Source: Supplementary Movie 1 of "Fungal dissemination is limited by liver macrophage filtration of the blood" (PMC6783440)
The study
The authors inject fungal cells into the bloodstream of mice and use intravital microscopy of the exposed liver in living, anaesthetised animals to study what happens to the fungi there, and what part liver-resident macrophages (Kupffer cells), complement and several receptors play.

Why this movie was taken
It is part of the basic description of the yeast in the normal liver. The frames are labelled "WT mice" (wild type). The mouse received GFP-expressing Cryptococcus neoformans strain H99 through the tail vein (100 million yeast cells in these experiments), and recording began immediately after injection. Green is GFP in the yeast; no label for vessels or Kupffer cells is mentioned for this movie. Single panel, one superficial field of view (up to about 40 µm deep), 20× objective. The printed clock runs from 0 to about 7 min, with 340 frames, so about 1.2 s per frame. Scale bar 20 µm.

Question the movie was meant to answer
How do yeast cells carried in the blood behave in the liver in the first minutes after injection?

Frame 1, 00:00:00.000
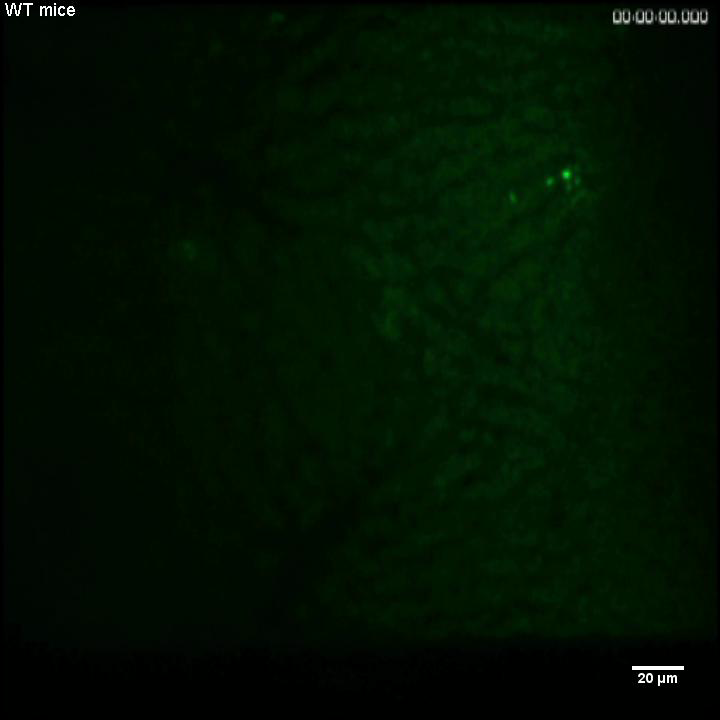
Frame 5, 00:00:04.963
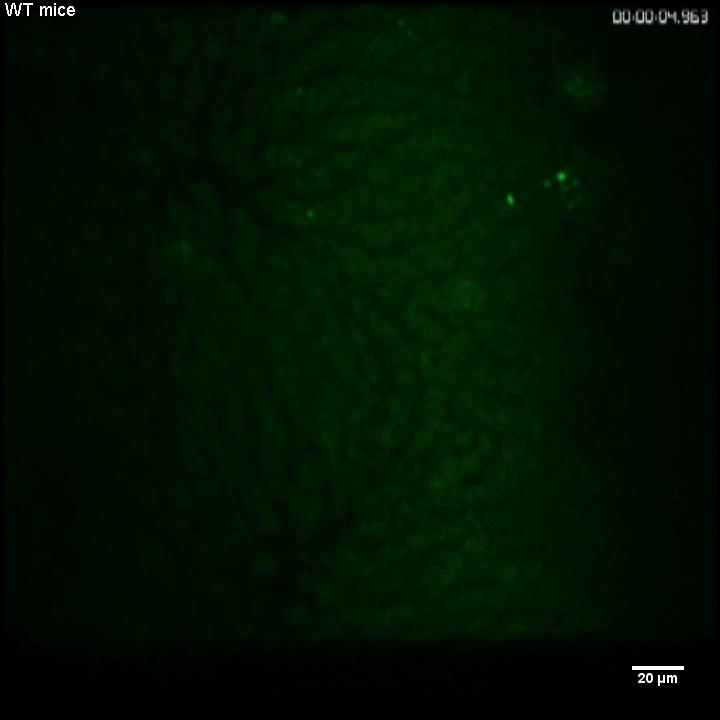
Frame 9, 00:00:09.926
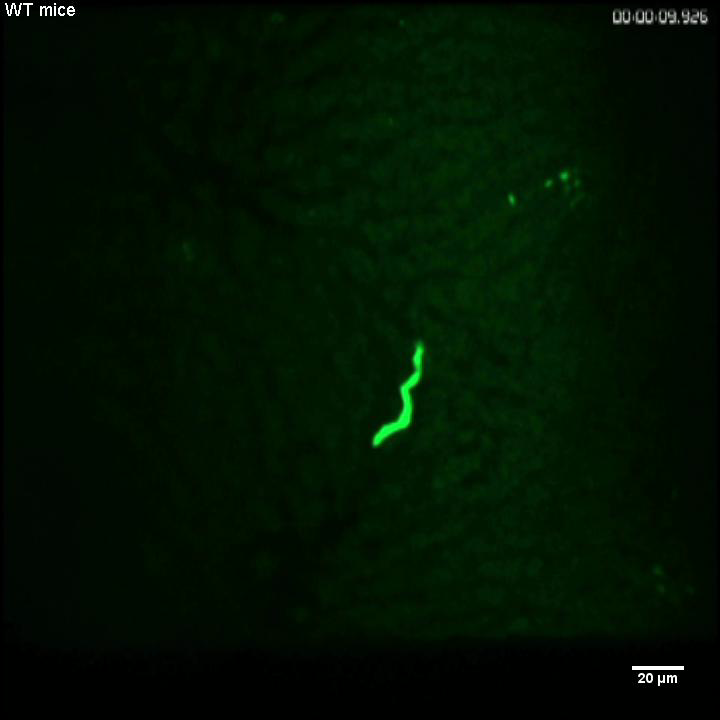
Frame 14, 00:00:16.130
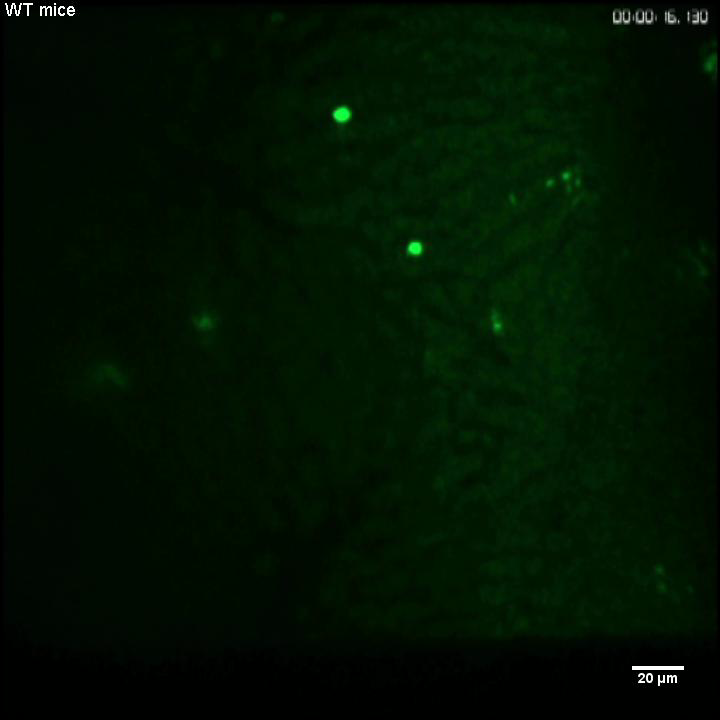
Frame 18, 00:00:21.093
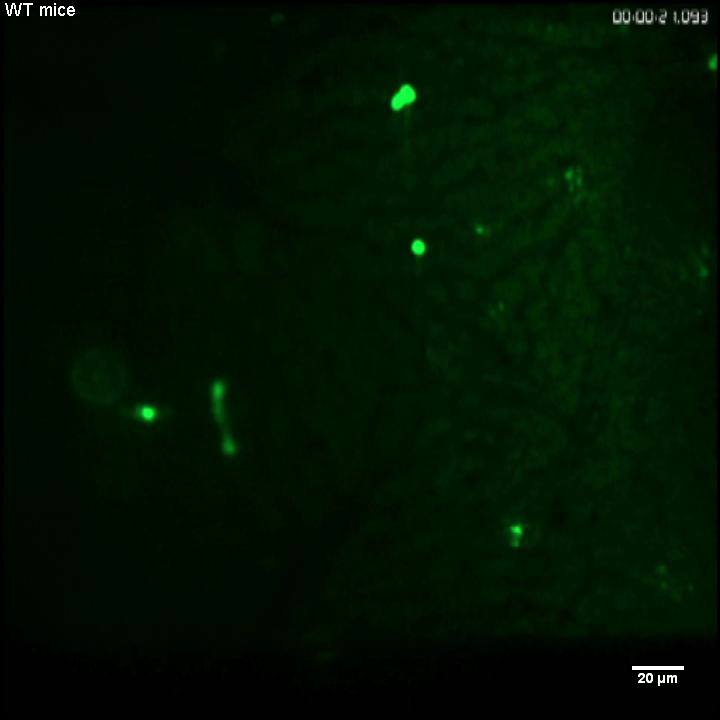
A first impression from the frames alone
Stopping seems to become less likely relative to passing as the minutes go by. Seen, using events logged in the notes: in the first 83 s about eight or more bright yeast stop and about three pass through. In the next 340 s only about four bright and three blurred yeast stop, while about seven or eight traces pass. The arrest rate falls several-fold, but the rate of passing falls much less. Inference: a dwindling bolus would lower both, so a changing ratio hints that capture sites fill up, that flow is diverted to wider paths, or that the yeast still circulating are a selected population, smaller or less adhesive. The counts are tiny, focus drifts and fast yeast are missed.

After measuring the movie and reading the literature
Fading of yeast stopping is not established
In one seven-minute movie, yeast seem to stop in the liver less often as time passes, but the trend rests on 21 clear events and one choice of dividing time, is not statistically supported, and runs against the paper's own counts over 30 minutes.

The first reader proposed that yeast become less likely to stop in the liver as minutes pass, hinting that capture sites fill or that survivors are less sticky. The decisive tests, a fresh second injection and many mice at fine time resolution, cannot be run here.

The raw counts are nearly right. Of 21 bright arrivals, 8 stop and 2 pass up to 83 s; 4 stop and 7 pass afterwards. The inference is weak. Fisher's test gives p=0.08, and the cut sits just before two passes at about 88 and 93 s; a cut at 100 s gives p=0.40, and allowing for choice of cut gives p=0.14. The direction remains mostly downward, however, and power to detect the claimed fall is only 43%.

One other panel is a fair replicate: the PBS-liposome liver, filmed from clock zero. Its 26 hand-checked bright events go the other way, 3/10 then 7/6 stop/pass (p=0.23), and the two livers combined show no effect at 83 s (odds ratio 1.09, p=1.0). Not everything agrees. With all automatic events, faint ones included, the pooled comparison leans towards the first reader: p=0.18 at 120 s and p=0.09 at 200 s. Those lists contain some focus errors. The classifier does see a real difference: 20 of 62 arrivals stop in the PBS liver, 3 of 73 after Kupffer cell depletion.

The paper measured this quantity. Capture probability in normal mice rises from about a quarter or a third in the first ten minutes to about 65% at 20-30 min, and captured cells accumulate to 50 min. This argues against lasting saturation or a poorly adhesive surviving population. Its first bin spans ten minutes, so an early dip is not excluded. Fewer arrivals with time are expected: circulating yeast have a half-life of about 0.7 min, and blood counts fall about fivefold between 1 and 5 min.

Among nine passers, three share one curved path and two share another. Both paths were in use from the first passers, so these five traces in one mouse give no sign of flow being diverted over time. Vessel width and flow were not measured.

What is seen is an uneven split of 21 events in one mouse. Its cause is untested. I judge it most probably small-number scatter on a dwindling supply (about 75%), with uneven focus and slow sampling adding noise. A minute-by-minute recount of the authors' five mice would settle it.

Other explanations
1. Capture sites fill up, about 5%. For: raw 8/2 then 4/7; pooled direction at 200 s. Against: captures continue to 50 min and capture probability rises; a newcomer stops beside an arrested yeast at f114-115. The decisive test, a second injection of fresh yeast, is not in these data.
2. Selection of less sticky or smaller survivors, about 8%. For: several late traces are thin or dim. Against: a thin passer is already there at f28-33, the f272-274 passer is thick and bright, and yeast at 10-30 min are captured more often. Size and stickiness were not measured.
3. Flow diverted to wider paths over time, about 4%. Of 9 passers, f8-10, f76 and f195-197 share one curved path (75-86% of the later traces within 12 px of the first) and f28-33 and f191-193 share another (82%). Both paths were in use from the first passers, and other late passers take other routes, which argues against a change with time. Vessel width and flow were not measured.
4. Uneven detection (focus, brighter background, slow sampling), about 8% as the main cause and likely a contributor. Not separately quantified.

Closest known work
PMC6783440 (source, opened): same quantity, 5 mice per group, coarser bins, opposite direction over 30 min. What is left as new is only a possible change inside its first 10 min, which these movies do not establish.
PMC7960509 (commentary on the source, opened at search hits): capture by Kupffer cells; no time-resolved stop fraction in the passages returned.
PMC13722319 (review, opened at search hits): Kupffer cell capture under flow; no passage on saturation returned.
PMC5256111 (not opened, abstract opening): second-order clearance of HIV-like particles, mainly by endothelium.
PMC9022829 (not opened, abstract opening): size-dependent trapping of cryptococcal cells in zebrafish vessels.

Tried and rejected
- Blob counts per frame vary with the focus oscillation; a transient detector with a 3-frame baseline caught too many focus events.
- All panels in one script returned nothing; rerun separately.
- Automatic labels have errors: the f63 stop was merged with the f72-76 passes, and PBS focus flickers and hops were listed as events. Bright events in the main movie and PBS were therefore hand-corrected; faint PBS, clodronate and C3-/- events remain automatic, and so do the pooled 120 s and 200 s tests on all events. Hand correction was by one unblinded reader; two ambiguous PBS events (f43, f335) were left out, and counting them against my reading gives 4/10 then 7/7.
- 'All late passers in one wide vessel': rejected, they take several separate routes.
- Not possible here: second injection, vessel width, flow speed, minute-by-minute counts in the authors' five mice.

